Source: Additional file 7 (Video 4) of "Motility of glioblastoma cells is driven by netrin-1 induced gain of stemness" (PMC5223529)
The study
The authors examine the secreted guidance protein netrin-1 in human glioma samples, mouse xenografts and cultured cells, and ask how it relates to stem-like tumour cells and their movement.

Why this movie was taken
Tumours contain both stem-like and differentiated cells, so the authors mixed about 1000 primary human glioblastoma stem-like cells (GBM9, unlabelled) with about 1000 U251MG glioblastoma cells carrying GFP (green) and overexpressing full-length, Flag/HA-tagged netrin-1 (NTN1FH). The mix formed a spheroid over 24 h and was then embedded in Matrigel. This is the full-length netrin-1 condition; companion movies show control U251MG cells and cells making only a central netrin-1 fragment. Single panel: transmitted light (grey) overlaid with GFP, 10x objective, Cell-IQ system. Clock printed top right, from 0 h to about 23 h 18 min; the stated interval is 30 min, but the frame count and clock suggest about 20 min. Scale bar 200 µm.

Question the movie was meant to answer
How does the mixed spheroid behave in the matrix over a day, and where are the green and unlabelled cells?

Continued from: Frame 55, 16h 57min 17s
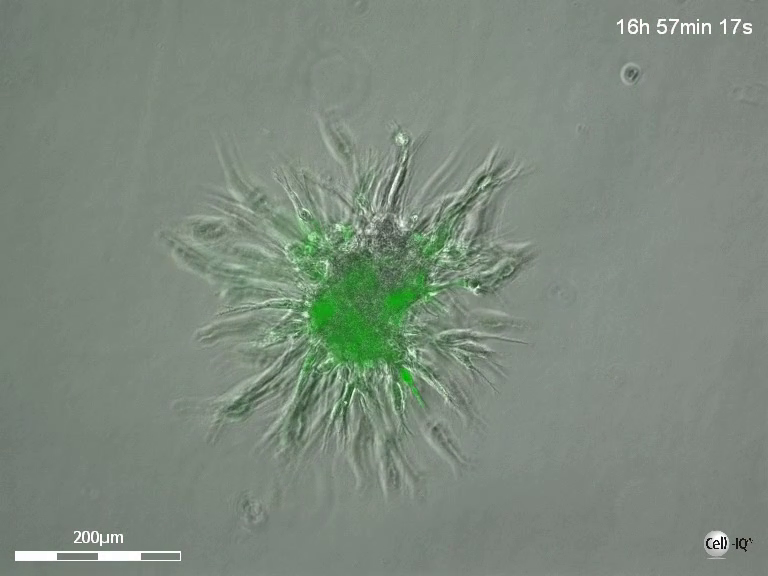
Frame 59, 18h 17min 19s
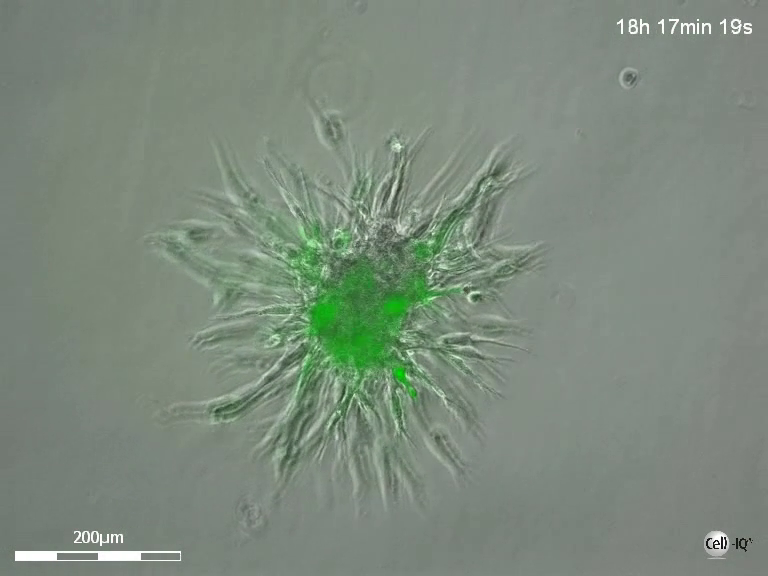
Invaders on opposite sides of the spheroid advance while U251MG cells nearer the core become more compact. Beside the cap's apex, the elongated body without clear GFP moves outward by roughly 20 µm behind a fine tip. This is actual body translocation, probably front anchorage followed by actomyosin traction. Both lateral fronts also extend, widening the fringe to about 480 µm around the intact core.

At the cap's shoulder on the lone U251MG cell's flank, a GFP-positive cell resolves as a 20-25 µm round body by 17 h 57 min. On the other shoulder, a rounded outline with a GFP rim appears. Temporary de-adhesion or mitotic entry would fit both, but neither divides. The bright GFP patch stretching from the core also condenses into an oval from 17 h 37 min, while its marked process persists.

The lone U251MG cell loses ground. Its new front shortens by about 10 µm, mostly within the first 20 minutes, and its body slips roughly 10 µm back toward the core, leaving a knobbed front joined to the body by a narrow waist. The new hold probably failed to carry traction, so withdrawn cytoplasm collected in the knob.

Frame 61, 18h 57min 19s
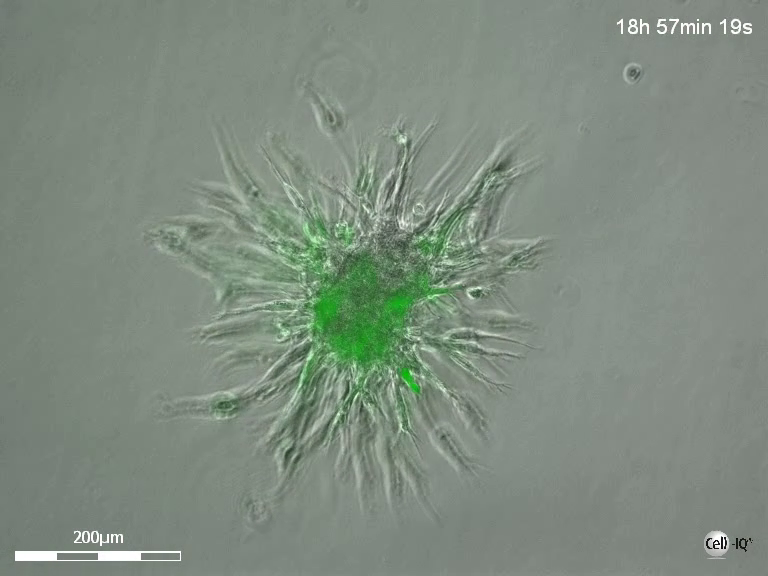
The lone U251MG cell draws its rear into its front, the step its earlier stalls lacked. Between 18 h 37 min and 18 h 57 min the narrow waist disappears and the teardrop becomes a straight GFP-filled rod. After discounting field drift, the rear moves roughly 8-10 µm away from the core while the tip holds, probably by rear release and contraction toward an anchored front. This only regains the ground it had just lost, so the cell makes no net advance.

At the cap's shoulders, both rounded U251MG cells stay round at 18 h 37 min, then become irregular by 18 h 57 min. Respreading is likely; no daughter pair resolves, though division or a focus shift cannot be excluded. Far out on the opposite flank, a faintly GFP-positive cell instead shortens into an oval, so marked cells also occupy the outer fringe. Beside the cap's apex, the unlabelled invader extends its fine tip by perhaps 15-20 µm, and its body follows by roughly 10 µm. Overall width stays near 480-490 µm around an intact core, whose fading GFP patches are probably an imaging change.

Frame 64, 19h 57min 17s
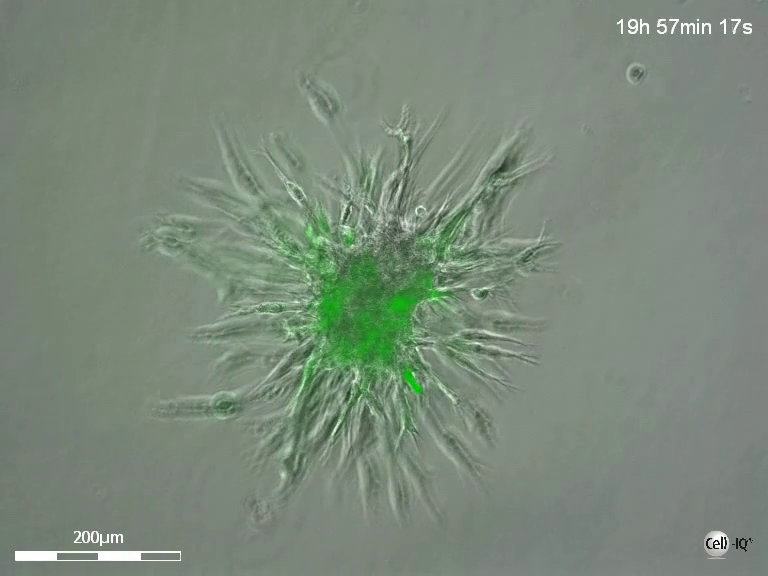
The invader beside the cap's apex keeps pulling its body up behind an anchored tip. Its body, without clear GFP, moves roughly 15-20 µm outward while the tip gains little, so the cell shortens toward its front, probably by actomyosin pulling.

The cap's long-held apical invader also resumes: its compact swelling opens into branches by 19 h 17 min, and a new tip extends about 20-25 µm by 19 h 37 min. Cytoplasm stored behind the front probably feeds this renewed sampling of the matrix.

On the shoulder opposite the lone U251MG cell, the formerly rounded GFP-positive cell becomes smaller in outline as a dark, elongated extension appears outward from it. Respreading is likely, though the extension could belong to a neighbour. The lone U251MG cell stays a rod without clear advance, so its rear retraction has not yet led to a new front. The marked cell beside it does better: behind its splayed tip, the brightest GFP moves roughly 10-15 µm outward, probably as the cell body flows toward its anchored front. The fringe reaches about 500 µm around the intact core.

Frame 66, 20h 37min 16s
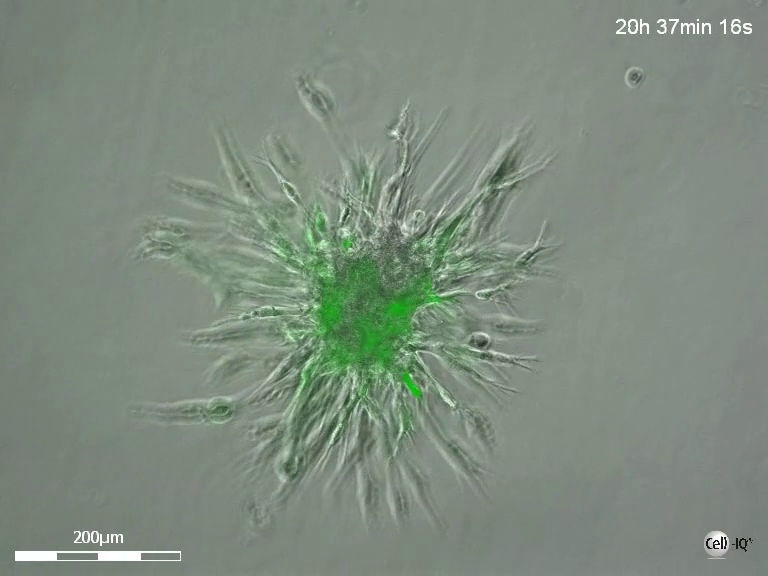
Outer cells keep extending while others let go of the matrix. On the flank opposite the lone U251MG cell, a long process outward of the faintly GFP-positive oval cell lengthens steadily by some 20-25 µm, while the oval body moves only about 5 µm. The process carries no detectable GFP although the oval does, so it may belong to an unlabelled neighbour passing alongside; a GFP-poor extension of the U251MG cell itself is the alternative. Either way, an actin-based front probably leads and a body has yet to follow.

On the lone cell's flank, a process without clear GFP gives way to a crisp, roughly 20-25 µm round cell between 20 h 17 min and 20 h 37 min. Mitotic entry or de-adhesion would fit; no division is seen. Another rounded body becomes clearer in the opposite fringe near the GFP-rich end.

The cap's apical invader pulls in a side branch and narrows to one main tip, probably choosing among trial holds. The lone U251MG cell remains a stalled rod. The fringe reaches about 515 µm around an intact core.

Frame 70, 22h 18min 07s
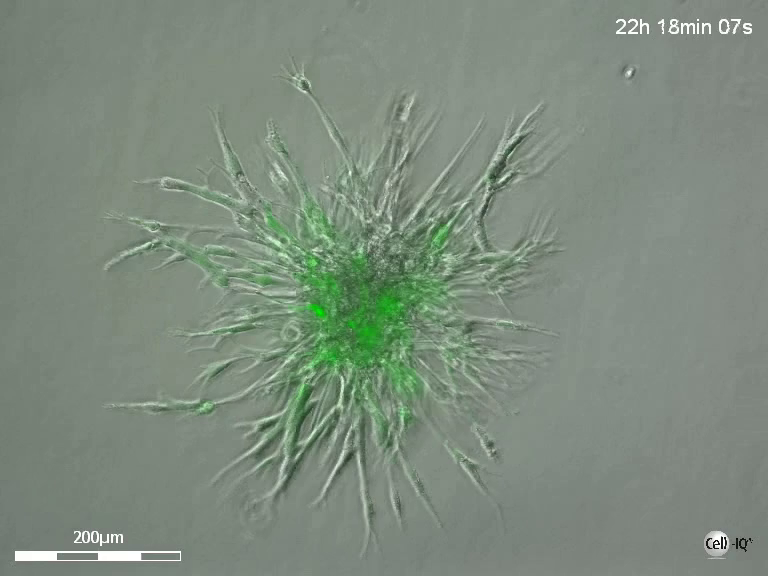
Surface cells keep pulling themselves into the matrix, and a deeper or shallower layer of that invasion is now exposed. Up to 21 h 37 min, the front on the flank opposite the lone U251MG cell, nearest the cap, advances steadily by some 20-25 µm. The apex-side invader's body gains about 15 µm, while the lone cell remains a rod. On its flank, the crisp round cell stays round at 20 h 57 min, then gives way by 21 h 17 min to two tapered outlines meeting at a bright line. These could be daughters after about 40 minutes of rounding, but a similar line crossed the cell before it rounded, so respreading after de-adhesion remains possible.

The abrupt change by 22 h 18 min is largely a focus shift, shared with the companion movies: the lone rod has become diffuse GFP, which is not evidence of death or dispersal. The apex-side invader now shows a fan of fine tip spikes, probably filopodia testing the matrix, and a slender tail to the spheroid. Far out on the opposite flank, GFP is confined to a compact round body beside an unlabelled strand that runs from the spheroid past it into the long process, so that process is probably a separate cell. Faint GFP along several other long processes shows that U251MG cells reach the outer fringe, so earlier GFP-negative calls from one plane were less secure. The fringe reaches about 550 µm around an intact core.

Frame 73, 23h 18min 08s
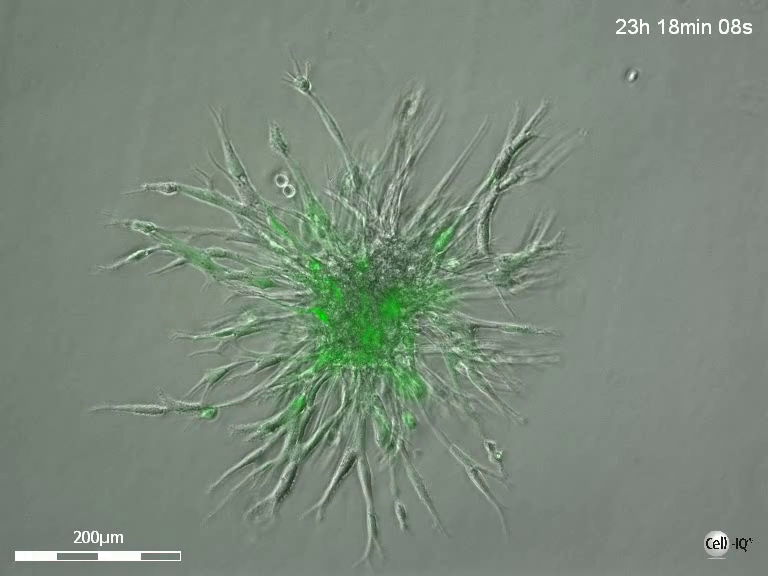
An invading cell beside the apex-side invader divides, the first unambiguous division of the movie. At 22 h 18 min it is a blurred, elongated body lying within about 10 µm of where a slim spindle-shaped invader sat before the focus shift, so it is probably that same migrating cell. It rounds into a crisp cell of 20-25 µm by 22 h 58 min, and by 23 h 18 min two touching round bodies of roughly 14 µm replace it. Probably it loosened its matrix hold for mitosis and completed, or nearly completed, cytokinesis within the last 20 minutes. It has no clear GFP, so it may be GBM9. Some earlier rounded cells could therefore have been mitotic too.

Neighbours keep invading. On the flank toward the GFP-rich end, the long unlabelled process extends roughly 20 µm, mostly after 22 h 38 min, while the compact GFP-marked body at its base stays put. The apex-side invader holds its spiky tip. The fringe reaches about 580 µm around an intact core, with marked and apparently unlabelled cells throughout. The companion spheroid with control U251MG cells, similar in starting size, spans about 700 µm by this time, and the netrin-fragment one about 550 µm. Single spheroids cannot rank the conditions, but overexpressed full-length netrin-1 is clearly not needed for this invasion.

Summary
A mixed glioblastoma spheroid invades Matrigel from its surface while its core stays cohesive. Surface cells extend protrusions, probably actin-driven and integrin-anchored, then pull their bodies along them. At 0 h the compact aggregate bears only fine spikes, which lengthen by 1 h 15 min and form a dense fringe by 4 h 37 min. From about 6 h, cell bodies follow, including a GFP-bright U251MG cell that is nearly separate from the core by 10 h 37 min but then makes almost no net advance. Invasion is asynchronous: cells stall, retract, round up and respread while neighbours advance. The fringe widens from about 235 µm at 4 h 37 min to 415 µm at 13 h 17 min, 480 µm at 18 h 17 min and 580 µm at 23 h 18 min, when one invader divides. Secreted netrin-1 could act on both populations by altering adhesion or motility, but the movie does not show its action.

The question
The movie answers the question partly. It shows clearly that the spheroid does not simply stay compact: it sends out radial invaders on all sides around a persistent core (0 h, 8 h 37 min, 13 h 57 min, 18 h 17 min and 23 h 18 min). GFP-marked U251MG cells fill much of the core and also invade, as the bright cell at 8 h 37 min and the marked outer cells at 23 h 18 min show. Many invaders show no clear GFP and are probably GBM9, but weak expression or focus could hide the label, so neither population can be said to lead. The GFP jump at 3 h 17 min and the focus shift by 22 h 18 min also occur in the companion movies, so they are imaging changes and limit GFP comparisons over time. The companion spheroid with control U251MG cells starts at a similar size, forms the same kind of fringe and spans more, about 700 µm, by 23 h 18 min; the netrin-fragment spheroid spans about 550 µm. Full-length netrin-1 overexpression is therefore not needed for invasion and does not visibly increase its spread here, but one spheroid per condition cannot show whether it slows it. In other glioma lines, cells' own netrin slowed migration and promoted focal adhesions [PMC3182204], so an effect in that direction is plausible.

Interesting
The largely unlabelled cap stays recognisable throughout, including at 18 h 17 min and 23 h 18 min, although its boundary blurs late as GFP in the core becomes patchy. The populations may sort by differential adhesion or simply mix poorly. The control aggregate instead starts with a marked centre and an unlabelled rim, so the pattern may vary between spheroids. Confidence is moderate from one focal plane; labelling GBM9 with a second fluorophore, confocal imaging and cadherin perturbation would test it.

Several invaders round up and later elongate, around 12-15 h and 20-21 h. One of these may leave two daughters at 21 h 17 min, and another rounded cell divides unmistakably by 23 h 18 min. Temporary de-adhesion and mitosis may both interrupt invasion; in other cells they produce similar contractile rounding [PMC10165398], so shape alone cannot separate them. A histone reporter, a cell-cycle sensor and myosin inhibition would.

The invader beside the apex keeps advancing, its tip reaching ahead and its body following, and ends with a spiky, fan-shaped tip resembling a growth cone. Netrin-1 guides growth cones in other systems, so a shared mechanism is possible but speculative. Imaging F-actin and blocking netrin receptors or integrins, beside replicate control spheroids, would test it.

